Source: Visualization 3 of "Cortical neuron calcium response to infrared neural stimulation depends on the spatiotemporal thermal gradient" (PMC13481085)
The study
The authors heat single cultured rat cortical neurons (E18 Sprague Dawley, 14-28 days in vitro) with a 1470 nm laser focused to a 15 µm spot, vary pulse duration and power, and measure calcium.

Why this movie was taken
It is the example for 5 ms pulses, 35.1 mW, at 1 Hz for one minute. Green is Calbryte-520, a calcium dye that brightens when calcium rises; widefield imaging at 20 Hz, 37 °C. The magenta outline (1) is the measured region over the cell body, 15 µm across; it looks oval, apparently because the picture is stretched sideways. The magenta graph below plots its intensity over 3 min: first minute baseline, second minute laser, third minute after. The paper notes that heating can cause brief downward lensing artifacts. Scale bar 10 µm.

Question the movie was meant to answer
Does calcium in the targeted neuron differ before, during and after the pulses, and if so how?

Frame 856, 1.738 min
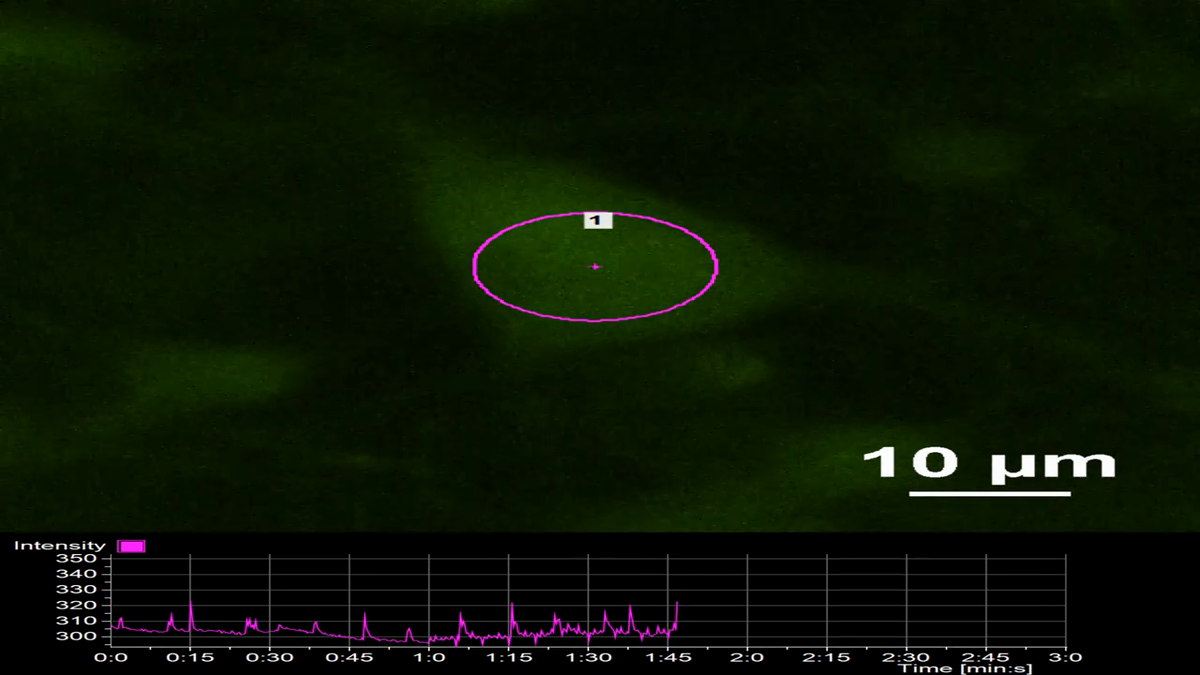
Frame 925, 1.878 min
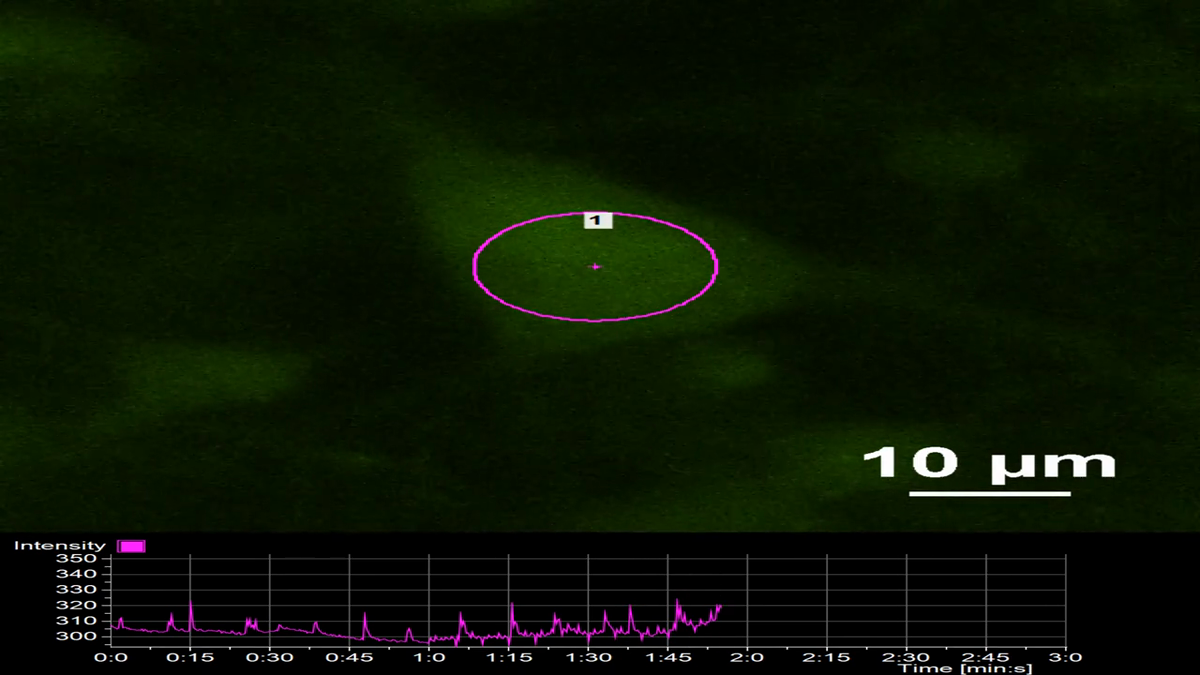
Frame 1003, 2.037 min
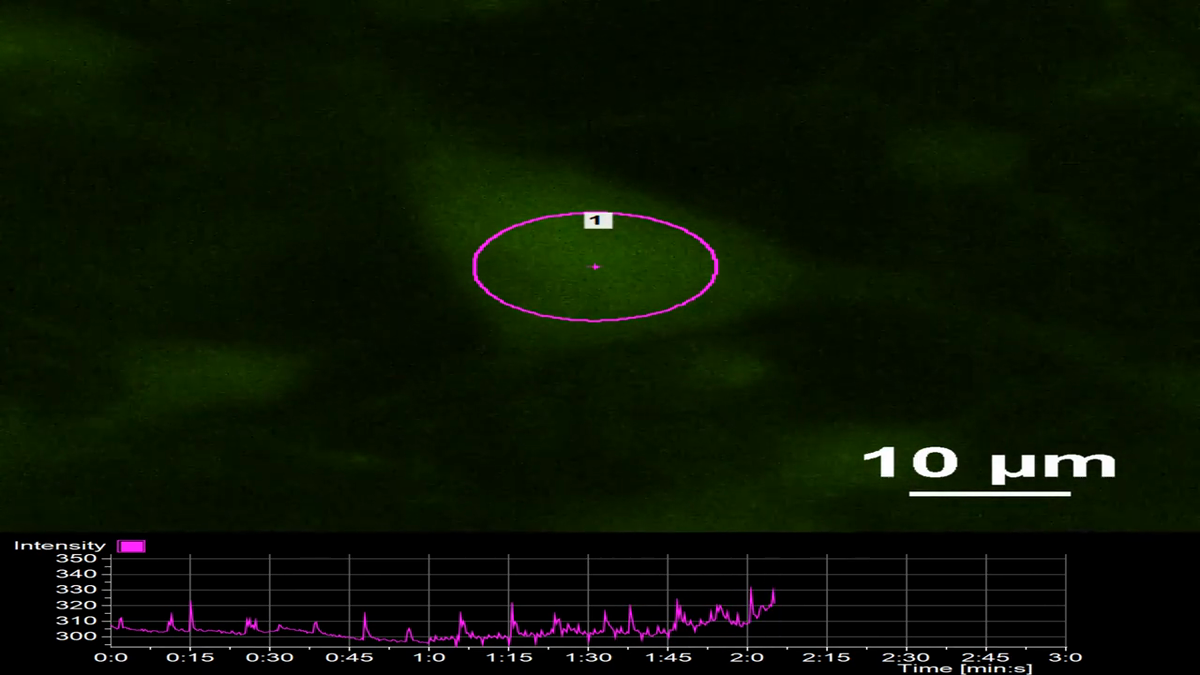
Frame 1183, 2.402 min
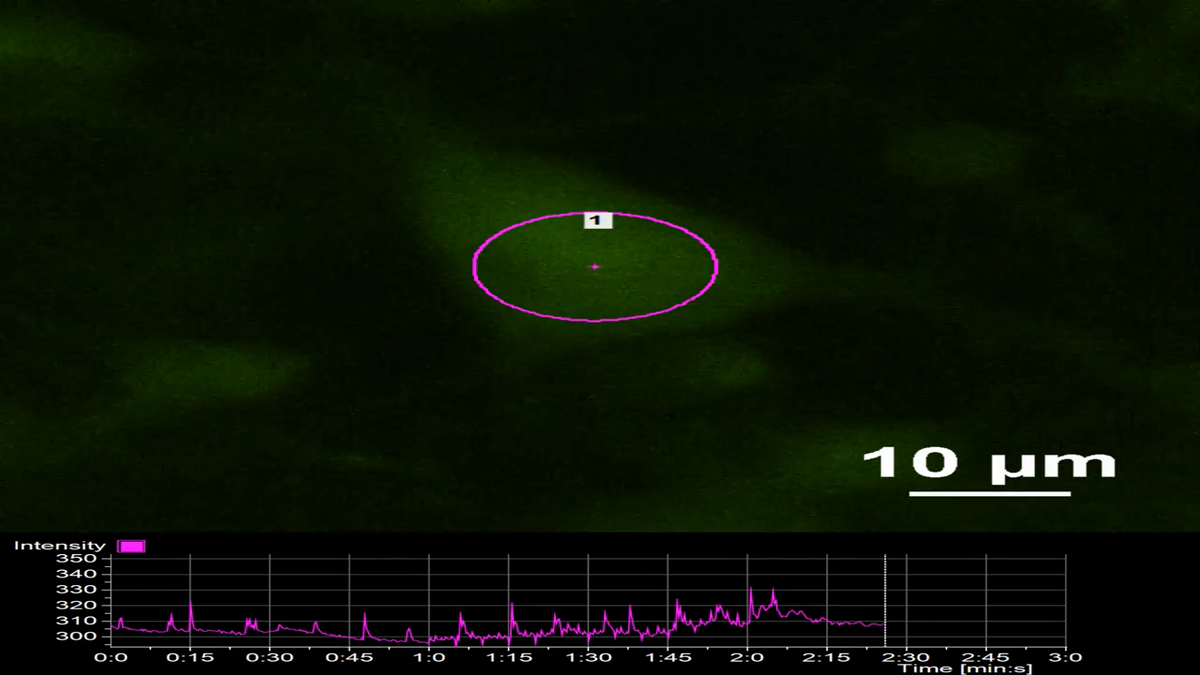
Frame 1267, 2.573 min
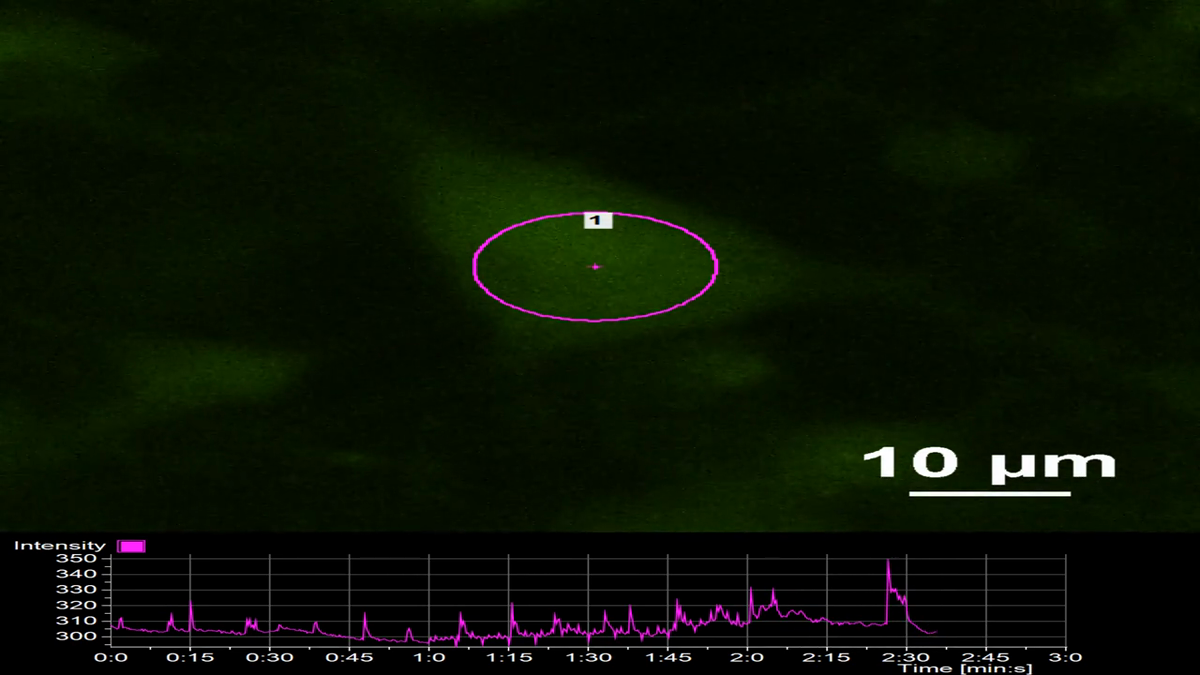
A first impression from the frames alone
Soma-only lift keeps rising after the scheduled pulses end and relaxes over tens of seconds. Seen: after 2:00 on the graph clock the signal between two shared bursts drifts up from about 312 to 320 in the soma alone. It then eases to 307-308 over about 20 s, still some 10 counts above the pre-laser level. Established: heat in a 15 µm spot leaves within milliseconds to well under a second, so the temperature of the moment cannot hold the lift. Inference: a self-sustaining cellular after-effect such as store release, persistent firing, a slow leak or impaired extrusion. Exact pulse times are not marked in the movie.

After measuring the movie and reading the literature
Heated spot stays bright after laser stops
In one nerve cell heated by a minute of tiny laser pulses, the calcium-dye signal stayed raised for about a minute afterwards in a fixed patch roughly 9 micrometres wide at the heated centre; the lasting rise itself is already reported in the source paper.

A cultured neuron was heated at its soma centre for one minute with 5 ms infrared pulses. The first reader saw the soma's calcium signal keep rising after the pulses and then relax over about 20 s.

What cannot be tested comes first. There is no trigger record, and pulse dips in this movie are clear only up to 110 s on the graph. That the laser stopped near 2:00 rests on the stated protocol and on Visualization 4, whose dips end at 118.1 s. The cause is untested: no dye control, nuclear stain or store block.

The lift is real in this cell. The trace is 11.5 counts above its pre-laser level at 2:15-2:25. Core minus rim is about 14.5 units then, against a pre-laser SD of 0.44. The dendrite bases and a neighbour do not share it. A lift also outlasts the laser in both other calcium movies, so 3 of 3, but growth after the laser is absent in Visualization 4 and untestable in 5.

The time course needs correcting. The upward drift is two clusters of brief local events on a raised base. The lift is then flat for 15 s, steps down across one large network burst, and declines slowly; about 60% of the plateau remains at the end. Bleaching makes the raw graph look more recovered than it is.

The place needs correcting too. The lift is a round patch about 9 um wide that does not measurably widen for about 55 s. A simpler fit did show widening, so this depends on the model. Visualization 4 also shows no widening, with weaker fits; Visualization 5 is saturated, and its rim rose as well. Network bursts reach core and rim about equally before the laser (7 bursts) and after it (5), which speaks against persistent firing here. In heated sensory neurons, soma halves converged in 3 s. By inference, the patch is either fed continuously by release or leak, or held in the nucleus, organelles or altered dye. The local events favour calcium, but the second fits a patch poorly, and burst gain does not exclude thickening.

The basic finding is in the source. It states that reactive and damaged cells retained elevated calcium, plots this in Fig. 1E, and shows a similar plateau, burst and lower plateau in Fig. S2A. All seven figures were viewed. What remains new is only the patch shape, seen in one cell and supported weakly in a second. Confocal imaging with a nuclear stain and reference dye would test it.

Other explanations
1. Nucleus or dye-loaded organelles (about 25%). For: 9 um round shape; bursts already decayed slightly slower in the core before the laser (late/peak 0.15 v 0.06) and clearly slower in the one isolated burst afterwards (0.41 v 0.09). Against: calcium crossed the nuclear envelope freely in hippocampal neurons (PMC1950097). Untested: nucleus is not stained or resolved.

2. Heat-altered or immobilised dye, or local thickening, without calcium change (about 20%). For: fixed patch, flat plateau. Against: rises and falls within 2-3 s and a step down after the 144-s burst. Burst gain does not settle it: thickening would predict roughly 1.2, and the post-laser interval 0.88-1.30 includes that; during the laser it was 1.16 (1.03-1.39).

3. Persistent firing or network activity (about 5%). Against, in 1 cell: rim, dendrites and a neighbour do not share the lift, whereas bursts appear in all of them.

4. Pulses continuing past 2:05, residual heat, focus, drift or bleaching (about 5%). Against: Visualization 4 dips end at 118.1 s; modelled relaxation is 0.9 ms for 5 ms pulses and Fig. 2C shows heat gone within tens of ms; no drift; bleaching goes downward. A trigger record is missing.

5. Sub-lethal damage or membrane pores, one possible form of the local source. The source discusses nanopores. Untested here: no propidium iodide.

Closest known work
PMC13481085 (source, opened): the same after-effect, reported and plotted. Left as new: only its shape inside the soma, seen in 1 cell with weaker support in a second.
PMC9393153 (nearest other paper, opened): 1475 nm pulses on rat DRG neurons; calcium outlasted heat by 10 s to 10 min (same). Heated and unheated soma halves converged in 3 s (differs from a patch still about 9 um wide after about 55 s). Different cell type, dye, spot (55 um) and clearance.
PMC13557455 (opened in passages): cortical neurons with GCaMP8f; basal somatic rise after infrared pulses and spine activity up to 80 min; no fixed somatic patch in the passages read.
PMC1950097 (opened in passages): uncaged calcium equilibrates across the nuclear envelope; no heating.
PMC11469046 (search only): photothermal local calcium release from capsules in endo-lysosomes.
PMC8105372 (search only): infrared-evoked GCaMP6f signals in cortex.

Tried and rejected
- Slow diffusive spread with conserved integral: a first fit gave widths growing from 8.2 to 9.7 x 11.4 um. Refitting with free bleaching, offset and burst terms gave widths of 8.6-9.5 um and an integral falling from about 290 to 184. Rejected, but it shows the 'no widening' result depends on the fit model.
- Single exponential relaxation (tau 43 +/- 9 s): misleading, because the plateau is flat and then steps.
- Core burst gain as a test of thickening: inconclusive.
- Drift and spliced or repeated frames: excluded.
- Frame time as the graph clock: wrong by up to about 3 s; aligned on burst peaks.
- Core high-pass noise as a pulse detector: too few kept frames to use.
- Visualization 5 width fits: meaningless, because a neighbouring process brightens and the centre saturates.

